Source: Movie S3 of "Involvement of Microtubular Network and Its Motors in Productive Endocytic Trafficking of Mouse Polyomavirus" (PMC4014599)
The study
The authors infect cultured mouse 3T6 fibroblasts with mouse polyomavirus (MPyV), a small non-enveloped DNA virus taken up by endocytosis. They follow virus particles by live imaging and test what the cytoskeleton and its motors do in their transport.

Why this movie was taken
It accompanies the single-particle tracking of virions and looks at the actin cytoskeleton in living infected cells. The cells stably express EGFP-tagged β-actin (green); virions are labelled with Alexa Fluor 546 (red). No drug treatment is mentioned. Left panel: the two fluorescence signals merged; right panel: the matching transmission-light sequence. Confocal time-lapse at 37°C, one image every 4 s; 72 frames, so about 5 min if every image is kept. The matching still figure is from a cell 45 min after infection; that this movie starts at that time is likely but not certain. No clock or scale bar is visible in the first and last frames.

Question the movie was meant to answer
How do virus particles move in the cell, and what is the relation, if any, between them and the EGFP-actin signal over time?

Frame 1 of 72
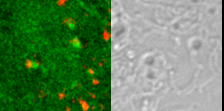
The mouse fibroblast is handling polyomavirus that it has probably already begun to take in, and actin is concentrated beside only some of the virus. Each virion is a capsid about 45 nm across that binds sialylated gangliosides, enters in small vesicles and travels through endosomes toward the ER, as known from other work. The larger Alexa 546 spots are therefore probably virion clusters or endosomes carrying several particles, although some virus may still be on the surface.

EGFP-β-actin reports both monomers and filaments. The mottled signal across the cytoplasm is probably the soluble pool plus fine cortical meshwork; no thick stress fibres stand out here. Against it, three virus-bearing structures each have a dense actin patch, pressed mostly against one side and partly overlapping the virions. Many other virus spots, including some of the brightest, lack a comparable patch, so virus cargo alone does not guarantee actin assembly.

This one-sided arrangement would suit Arp2/3-driven polymerization on an endosome, which in other systems pushes vesicles or helps shape and divide their membranes. A passive actin cage or chance overlap would look similar in one frame. The time-lapse will test whether patch and virus move together, and whether actin trails the moving virus.

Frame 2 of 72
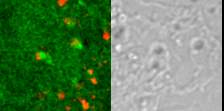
One virus-bearing structure made a fast jump with its actin patch still attached, which favours a physical link over chance overlap. In one frame interval (about 4 s if every image is kept), the lower-left virus cluster moved more than its own width while most other virus spots barely shifted, so this is not drift of the whole cell. Two phase-dark bodies beside it in transmitted light moved in much the same direction, so the virus may be attached to a larger vesicle or vacuole complex.

The moving patch has also grown an actin extension, a rapid rearrangement that probably reflects filament assembly. However, the extension points sideways to the net displacement, and the patch does not sit behind the virus. A simple comet tail pushing from the rear is therefore not shown; a curved path, or microtubule motors hauling the complex with its actin, remain possible. The middle structure keeps its one-sided patch while hardly moving, so actin association alone does not guarantee fast transport.

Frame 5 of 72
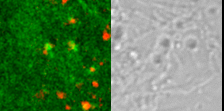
The left-hand virus-actin complex keeps travelling at a steadier pace toward the middle complex, and its actin is being rebuilt on the way. Over about 12 s, the larger phase-dark body beside it follows nearly the same path, strengthening the idea that virions and actin are attached to a vacuole-like organelle. The middle complex, nearly still before, now drifts the opposite way with its own dark body, so the two converge and uniform cell drift cannot explain this.

The actin extension breaks up into a separate spot, about half as bright as the main patch, which follows behind the complex in every image. Filament shedding or severing, with the fragment carried along, could leave such a spot. The main patch persists but now lies ahead of the brightest virus spot, with weaker virus signal on its other side. If the panels align, actin trails the left vacuole but leads the middle one. Simple pushing from behind therefore does not explain both; motor-driven transport with attached, turning-over actin remains plausible. The third, upper patch fluctuates, ending no brighter than it began and weaker than the other two, and many actin-poor virus spots barely move.

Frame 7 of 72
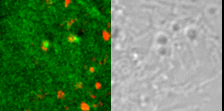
The two virus-bearing vacuoles stop converging. Within about 8 s the middle one turns sharply and travels more than its own width, while the left one drifts a shorter way in a similar but more leftward direction. Most virus spots elsewhere barely move, so this is local transport.

Small voids in the EGFP-actin signal now match the dark bodies in transmitted light. This shows that the panels align and supports fluid-filled vacuoles that exclude cytoplasmic actin, with virions and actin at or near their edges.

The middle patch, which led its vacuole earlier, now lies behind and to one side of it, between vacuole and virions, where polymerization could push. The left patch is more sideways to its path and has become more compact. The turn may therefore reflect actin force, but a motor switching tracks would look similar, and the patch may simply be carried along. The smaller dark body has also closed in on the left vacuole, without visible fusion.

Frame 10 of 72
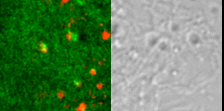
The middle virus-actin complex is now separating from its neighbouring vacuole, so the earlier picture of virions, actin and vacuole as one tightly joined unit was too strong. The virions and their patch step away in the first image interval, then nearly stall while the vacuole drifts the other way, opening a gap marked by the EGFP-actin void. The patch stays on the vacuole-facing side and overlaps the virions less. Actin thus trails the virions during their step, as pushing would require, but separate motors moving two organelles could also explain it.

On the left, the vacuole slides past its virions, covering more ground than they do, mostly at first. The virus cluster loosens into several lobes around the actin, then compacts again, suggesting a deformable endosome or a few loosely linked ones.

At a third, lower virus structure, actin brightens beside weak virus signal only in the latest image, possibly a new burst of assembly.

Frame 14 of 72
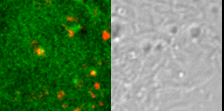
Actin at the middle complex now follows the vacuole more closely than the virions. The vacuole shifts past its virions, mostly in the first image interval, and the patch moves the same way in the next few seconds, while the main virus cluster shifts much less. The vacuole and cluster have stopped separating. By the end the patch has dimmed and spread into a band reaching toward the vacuole, where weak virus signal appears at its rim. This weakens the reading that actin pushes the virions. A loose network linking them to the vacuole, remodelled as it stretches, fits better, though filaments disassembling on one side and growing on the other would look similar.

On the left, the vacuole travels about twice as far as its virions and comes to lie partly over them, with virus signal spreading to either side, as expected if virions sit on its membrane or in small endosomes docked there. The actin focus dims by about a third but persists among the virions, so filaments are being lost gradually or replaced as they turn over.

At the lower structure, actin stays bright for most of the 16 s, with one brief dip, and weakens only in the last image, so this assembly outlasted a single flash.

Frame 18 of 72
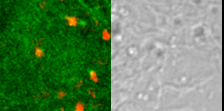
At the middle complex, the virions leave their actin behind, and the patch keeps station with the vacuole instead. The lower virus cluster travels up to the nearly stationary upper one over about 12 s; they then hold together as one compact mass, probably clustered endosomes, though fusion is not resolvable. A second phase-dark body beside them moves the same way, mostly in the first 8 s, so it may carry the moving cluster. Meanwhile the void-forming vacuole drifts slightly away. The actin band contracts into a focus that swings around the vacuole's near side at a constant distance of about one vacuole width, while its gap from the virions widens. This virus run therefore has no actin pushing behind it, and shared motor transport of loosely linked organelles fits better.

At the left, the dark bodies shift mainly in the last interval while the virions stay put, so that attachment is loose too. Their actin focus fades to about half and nearly disappears midway.

Near the lower right, an actin cap persists on one side of a virus structure that makes little net movement. A neighbouring virus body of similar brightness comes into contact with it at the end. The weak lower actin patch has faded.

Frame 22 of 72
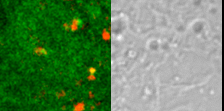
The lower-right virus structure, now two bodies in contact, comes apart again. A constriction appears within about 8 s, leaving actin with the upper body; by the end the bodies are distinct but still nearly touch. They were separate and about equally bright shortly before they joined, and their combined virus signal changes little as they part, so docking and undocking of two endosomes is the simplest reading. In other cells, actin at a dividing endosome is confined to the bud neck (PMC9274145). Here it caps one body rather than the neck between them, so fission is possible but less supported.

At the left, the dark bodies dip and then swing back, and the virions follow the same reversal over a smaller distance, so the link is loose but real. The cluster elongates, then flattens beside the vacuoles while an actin focus re-forms, first on their side, suggesting renewed assembly or a return to focus.

The middle virions barely travel. Their actin closes back against them as a crescent, and a small lobe carrying both virus and actin partly separates on the far side. Actin here accompanies changes in shape more than long-range movement.

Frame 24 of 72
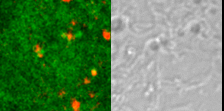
Two virus-bearing clusters now come apart. Near the lower right, the two bodies still touch after one interval; the lower one then moves off, opening a clear gap. Actin stays with the upper body, so the actin-poor partner travels farther, and actin does not simply mark the moving cargo. Completed fission is possible, but so is undocking of two endosomes.

The middle virions loosen into several lobes while moving downward, and a spot with little actin is left near their starting place. Their actin patch makes a similar downward move, weaker and more separate by the end but beside the virions, not behind them. Travel has therefore resumed without a rear tail. The larger vacuole shifts much less, so motor-driven pulling of loosely linked endosomes, with actin in tow, fits better than vacuole towing.

At the left, the virus cluster swings from crosswise to nearly upright, its actin on the vacuole side, while the smaller vacuole swings the opposite way. These organelles probably pivot around flexible contacts rather than turning as one rigid body.

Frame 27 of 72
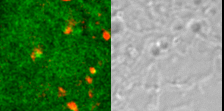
The left virus complex makes a fast round trip with its vacuole, and its actin does not set the direction. Within about 4 s the larger vacuole, virions and actin jump together toward the middle complex. Over the next 8 s they swing back, the vacuole overshooting its start by about half its width and the virions covering roughly two thirds of its path. That tightens the coupling I earlier called loose, at least for this vacuole, though the link still has slack; the smaller one shifts much less and somewhat the opposite way. Actin stays on the lower side of the large vacuole, behind it on the outward trip and ahead of it as the return begins. Opposing microtubule motors or an elastic tether fit this reversal better than steady actin pushing.

The middle virions also reverse, drifting back until they meet the spot left near their starting place. Their vacuole-side actin patch stays beside the vacuole and dims instead of following, while a smaller focus on their far side moves with them.

Near the lower right, the two bodies draw somewhat closer but remain distinct, so they may share a track or tether. Actin on the upper one is more one-sided at the end.

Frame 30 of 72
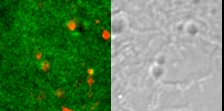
The left vacuole now makes its longest sustained run in recent intervals, and its virus cargo is pulled apart as it goes. The large vacuole shifts sideways, then travels downward more than two of its own widths within about 12 s, faster in the last two image intervals; the smaller one waits through the first, then follows. One virus body stays with the vacuole while another lags, so these are at least two separable carriers, and my tighter coupling holds for only part of the virus.

Actin first bridges the separating bodies, then dims into a faint patch on the trailing side of the leading one. Pushing from behind is possible here, but the patch weakens during the run, so motor pulling with actin as a stretched linker probably explains it better. The fan of virus streaks midway may be a deforming membrane or fast motion during scanning.

The middle virions gather upward into one compact mass beside the smaller dark body, which itself moves little. Their actin behaves as two populations: a small focus on their far side rises with them and then fades, while the other patch stays beneath, beside the larger vacuole, and strengthens. Actin can thus ride with virions or stay at the vacuole within one complex. The lower-right pair barely changes.

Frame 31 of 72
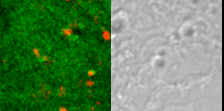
The left vacuole reverses its long run: within one interval (about 4 s) both dark bodies swing back up by nearly a large-vacuole width, and the virus bodies go with them over shorter distances. Actin, which could have been pushing from behind on the way down, lies ahead of the vacuole as the reversal starts and beside it by the end, so that possibility weakens. Opposing motors or recoil of a stretched tether would explain the reversal better. The leading virus body dims and breaks into weak patches along the vacuole, perhaps as its carrier deforms or leaves focus, while the lagging one stretches but stays compact.

The middle virions move down again with the smaller dark body, each by about three quarters of a large-vacuole width; the large vacuole shifts less. This supports the smaller body as their likelier carrier. The actin patch moves less than half as far as the virions and keeps to the large vacuole's lower edge, level with the virions rather than behind them. Weak virus signal remains above the vacuole. The lower-right pair scarcely changes.

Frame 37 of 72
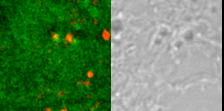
The left virus complex makes its longest run yet, up to the middle complex, and for once actin trails it where it could push. Over about 24 s its large vacuole travels roughly three of its own widths, fastest in the first interval and nearly stopped at the end. The smaller body swings from above it to below, as in pivoting around a flexible contact. The scattered virus signal gathers into a compact mass. After the first jump an actin focus stays on the vacuole's trailing side for about 16 s while it covers two of its widths; it stretches out behind once and brightens clearly late in the run. This is the best case so far for actin-assisted movement. Against actin as the only driver, the fastest jump comes before the focus takes that position, and speed and brightness do not rise together, so motors with actin assisting or in tow remain possible. The complexes end side by side, unmerged.

The middle virions move down, up and down again with the smaller dark body, strengthening the case that it is their carrier. Their actin keeps closer to the large vacuole and is dimmer at the end.

Near the lower right, the upper body loses its actin cap while its virus stays bright and nearly still, so net disassembly is likelier than focus loss, and actin is not a permanent coat.

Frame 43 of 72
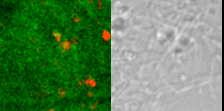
Virus cargo now travels with no visible actin focus: the lower-right body that lost its cap moves toward its partner, slowly at first, then faster, and touches it after about 12 s. They then form one joined virus mass, with a bright body at one end and weaker signal spread beside it. Motor transport along a shared track would explain this, though docking and fusion cannot be told apart.

The middle virions first edge away from the left complex, then swing back in the last 8 s, with the small dark body covering almost the same path. The large vacuole now goes nearly as far, so its coupling is stronger than in earlier moves. Actin stays on the virions' vacuole side throughout, then dims as the fast swing begins, which again argues against it driving the motion.

The left virions barely travel but stretch toward the middle cluster while their actin brightens and fades. The clusters end almost touching, after a weak virus-bearing strand briefly spans the gap, possibly a membrane tubule or small carriers.

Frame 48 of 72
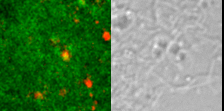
The middle virus complex pulls away from the left one, with actin at its leading edge during the fast phase, where it could not push. Its virions hold still at first and stretch into arms, one nearly touching the left virions. They then move downward by more than a large-vacuole width, mostly within 8 s, and stall as a compact mass. An actin focus forms among them as they stretch, shifts to their lower, leading side as they speed up, and is still there after they stall. A second patch on the upper side stays almost in place while the virions and large vacuole move down past it, and dims slightly at the end. That patch could mark where the complex was anchored, or a little trailing actin, but it does not keep pace as a propelling tail would, so motor hauling still fits better.

The large vacuole descends in step with the virions while the smaller body pivots beneath it, so my view of the smaller body as their main carrier was too exclusive. On the left, both dark bodies follow downward late, overtaking their dimming virions.

The joined lower-right virus bodies compact into one mass without an actin focus, which suits tight docking or fusion.

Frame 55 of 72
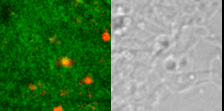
The middle complex moves on after its brief stall, but now the large vacuole slides past its virions rather than descending in step with them. Over about 28 s it travels roughly one and a half of its own widths, with a short pause, while the virions drift less than half as far. The smaller body first shifts sideways, so the virions end between the two dark bodies, with weak virus signal spreading toward both. They may sit at a flexible contact between these organelles, or in small endosomes docked to each.

Actin stays with the virions rather than following the vacuole. The separate upper patch disappears as overlap increases, through remodelling or rotation of the complex in depth. Neither offers a rear-pushing tail.

The left complex makes little net progress, so the two complexes separate further.

At the lower left, a virus spot seems to jump away within about 4 s and later return, suggesting bidirectional motor transport, though its identity is uncertain. The lower-right mass stretches and recompacts without an actin focus.

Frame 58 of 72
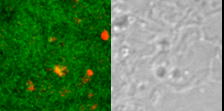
The middle complex is hauled as a unit over about 12 s, a change from the previous sliding of vacuole past virions. The large vacuole travels over one of its own widths and the smaller body at least as far, with the virions between them following almost as far. Coupling within the complex therefore switches between loose and tight, perhaps because only some contacts bear load at a time.

Actin rides with the virions throughout. Midway it extends briefly on their upper, trailing side, where it could push, but it soon lies among the virus lobes while travel continues. A sustained comet tail is not shown, and motor transport still fits better.

The joined lower-right mass stretches into a bright and a dimmer part, then its compact bright body moves up, leaving weak virus signal behind, without an actin focus. This favours docking over the complete fusion I considered, though fusion followed by fission could look the same.

The left complex barely travels. Its dark body blurs, probably changing depth.

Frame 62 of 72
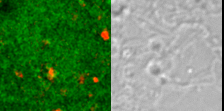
The middle complex reorganises by pivoting. The smaller dark body stays beside the large vacuole for about 8 s, then swings beneath it within one interval. The virions between them turn from a sprawling cluster into a narrow upright one, which supports a flexible contact linking the two organelles. Actin shifts among the virus lobes and ends partly on the trailing side, but forms no tail, so motor pulling on one organelle explains the swing better.

In the last interval, the left vacuole jumps sideways by nearly its own width, with its weak virions and actin in step, while the large vacuole makes a similar, shorter move. The brightest virus stays put, so perhaps a shared track or tether moves both.

At the lower left, a virus spot with no clear actin focus travels far, mostly within 8 s, then stalls. A small phase body coincides with it at both ends, suggesting its carrier.

The lower-right bright body breaks its bridge to the dimmer virus and leaves without visible actin, consistent with undocking or fission.

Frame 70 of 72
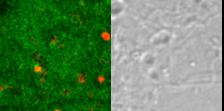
The left complex runs into the middle one without visible fusion, and the two then seem to trade sides. Its dark body swings down fastest in the first 4 s, then skirts the large vacuole for about 16 s. Within the next 8 s, a dark body with weak virus appears on the opposite side and moves off. It is probably the same organelle released from a tether or switching tracks, but close contact makes its identity, and any exchange of virions, uncertain.

Actin flares on the trailing side of the left virions during the first swing, where it could push. It soon fades while travel continues, and the departure shows no matching focus, so motors explain the whole path better.

The middle virions keep their actin and briefly stretch a virus strand toward the small body, supporting a flexible link. They then shift with both vacuole and small body. A distinct actin cap becomes clear on their vacuole side only as they stall, so it did not drive that move.

The lower-right bright body drifts farther from its former partner, still without actin.

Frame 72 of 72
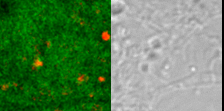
The middle complex shifts and pivots again, while the small vacuole that had moved off reverses and comes back. In the first 4 s the large vacuole and its virions move together toward the returning body, which carries its weak virus signal and ends beside the large vacuole, still distinct. Such a return suits a tether or bidirectional motors on a shared track, so its departure was not a lasting release.

In the last interval the small body swings beneath the virions by more than its own width. The weak virus strand that reached toward it disappears and a spot appears on its new side, as expected of virus-bearing membrane at a flexible contact.

Actin caps the virions' leading, vacuole-side edge during their first move, where it could not push, then largely overlaps them. Over the movie, actin has lain ahead of the moving organelles about as often as behind them, and its virus-linked foci are now about half as bright as at the start. It trailed a vacuole for some 16 s in one long run but never became a lasting tail. Motor transport remains the likelier main driver, inferred from motion alone.

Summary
In this fibroblast, polyomavirus appears to travel in endosome-like carriers, several loosely linked to vacuole-like organelles. EGFP-β-actin forms changing patches on some of them. Times assume one image every 4 s. At the start, three virus structures had one-sided actin patches, while many others had none. By 4 s the left complex had jumped with its patch attached, and it then moved toward the middle one. Between about 24 and 84 s, virions, actin and vacuoles repeatedly separated, regrouped and pivoted; by 68 s the middle virions had joined an upper cluster. The left vacuole made a round trip (about 92–104 s), ran the other way until 116 s, swung back by 120 s, then reached the middle complex by 144 s, with actin trailing it for about 16 s of that run. A lower-right virus body lost its actin cap by 144 s and joined its partner by about 156 s. The middle complex left by 188 s and was hauled as a unit from 216 to 228 s. The complexes met again during 244–276 s, without visible fusion. Virus-linked actin foci dimmed to about half over the movie, while cytoplasmic actin signal and a stationary virus body stayed steady. Bidirectional motor transport is the likeliest main driver, but motors were not imaged.

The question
The movie answers this partly. Virus-bearing structures move in bursts, pauses and reversals, while others, such as the bright actin-poor body near the right edge, barely move (frames 1–72). Some carry actin that travels with them (frames 1–2, 55–58, 72), so the association is real but selective and changeable. During clear movements of the two main vacuoles, actin lay ahead, beside or behind about equally often, and brighter actin did not mean faster movement. A visible focus was not needed (frames 37–43, 58–62). The best case for pushing is the left vacuole's run, with actin behind it (frames 32–36), but no lasting tail formed. In other work, microtubule-dependent transport serves polyomavirus infection, and disrupting actin before infection enhanced rather than blocked it (PMC7019765). Actin's role here remains open: without inhibitors, filament-specific labels or microtubule imaging, pushing, tethering and passive carriage cannot be fully separated.

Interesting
First, virions keep company with phase-dark bodies, at least some of which exclude EGFP-actin (frames 7, 14, 30). These may be macropinosomes or swollen endosomes, though lipid droplets are possible. I am fairly sure of the association, not of identity. Fluid-phase dextran, Rab5/Rab7 markers and a lipid-droplet dye would test it.

Second, the middle complex assembled during the movie. Its two dark bodies began about three vacuole widths apart, moving independently, and came within about one and a half by 120 s. Virions then moved more closely with both, most tightly at about 144–192 s, with sliding and pivoting still seen later (frames 48–62). Flexible membrane contacts or docked small endosomes could bear load intermittently. My confidence is moderate, because rotation in depth could mimic pivoting. Fast volumetric imaging and correlative electron microscopy could resolve the links.

Third, the lower-right pair touched, parted, rejoined and parted again (frames 18–62), once with an actin cap on one partner and later without a visible focus. The bodies were separate before first contact and their total virus signal stayed similar through the first separation, so reversible docking is likelier than division, and a role for actin in parting them is not shown. Confidence is low, from one example. Imaging an endosomal membrane marker with WASH and Arp2/3, then acutely inhibiting Arp2/3, would test whether docking or parting depends on branched actin.

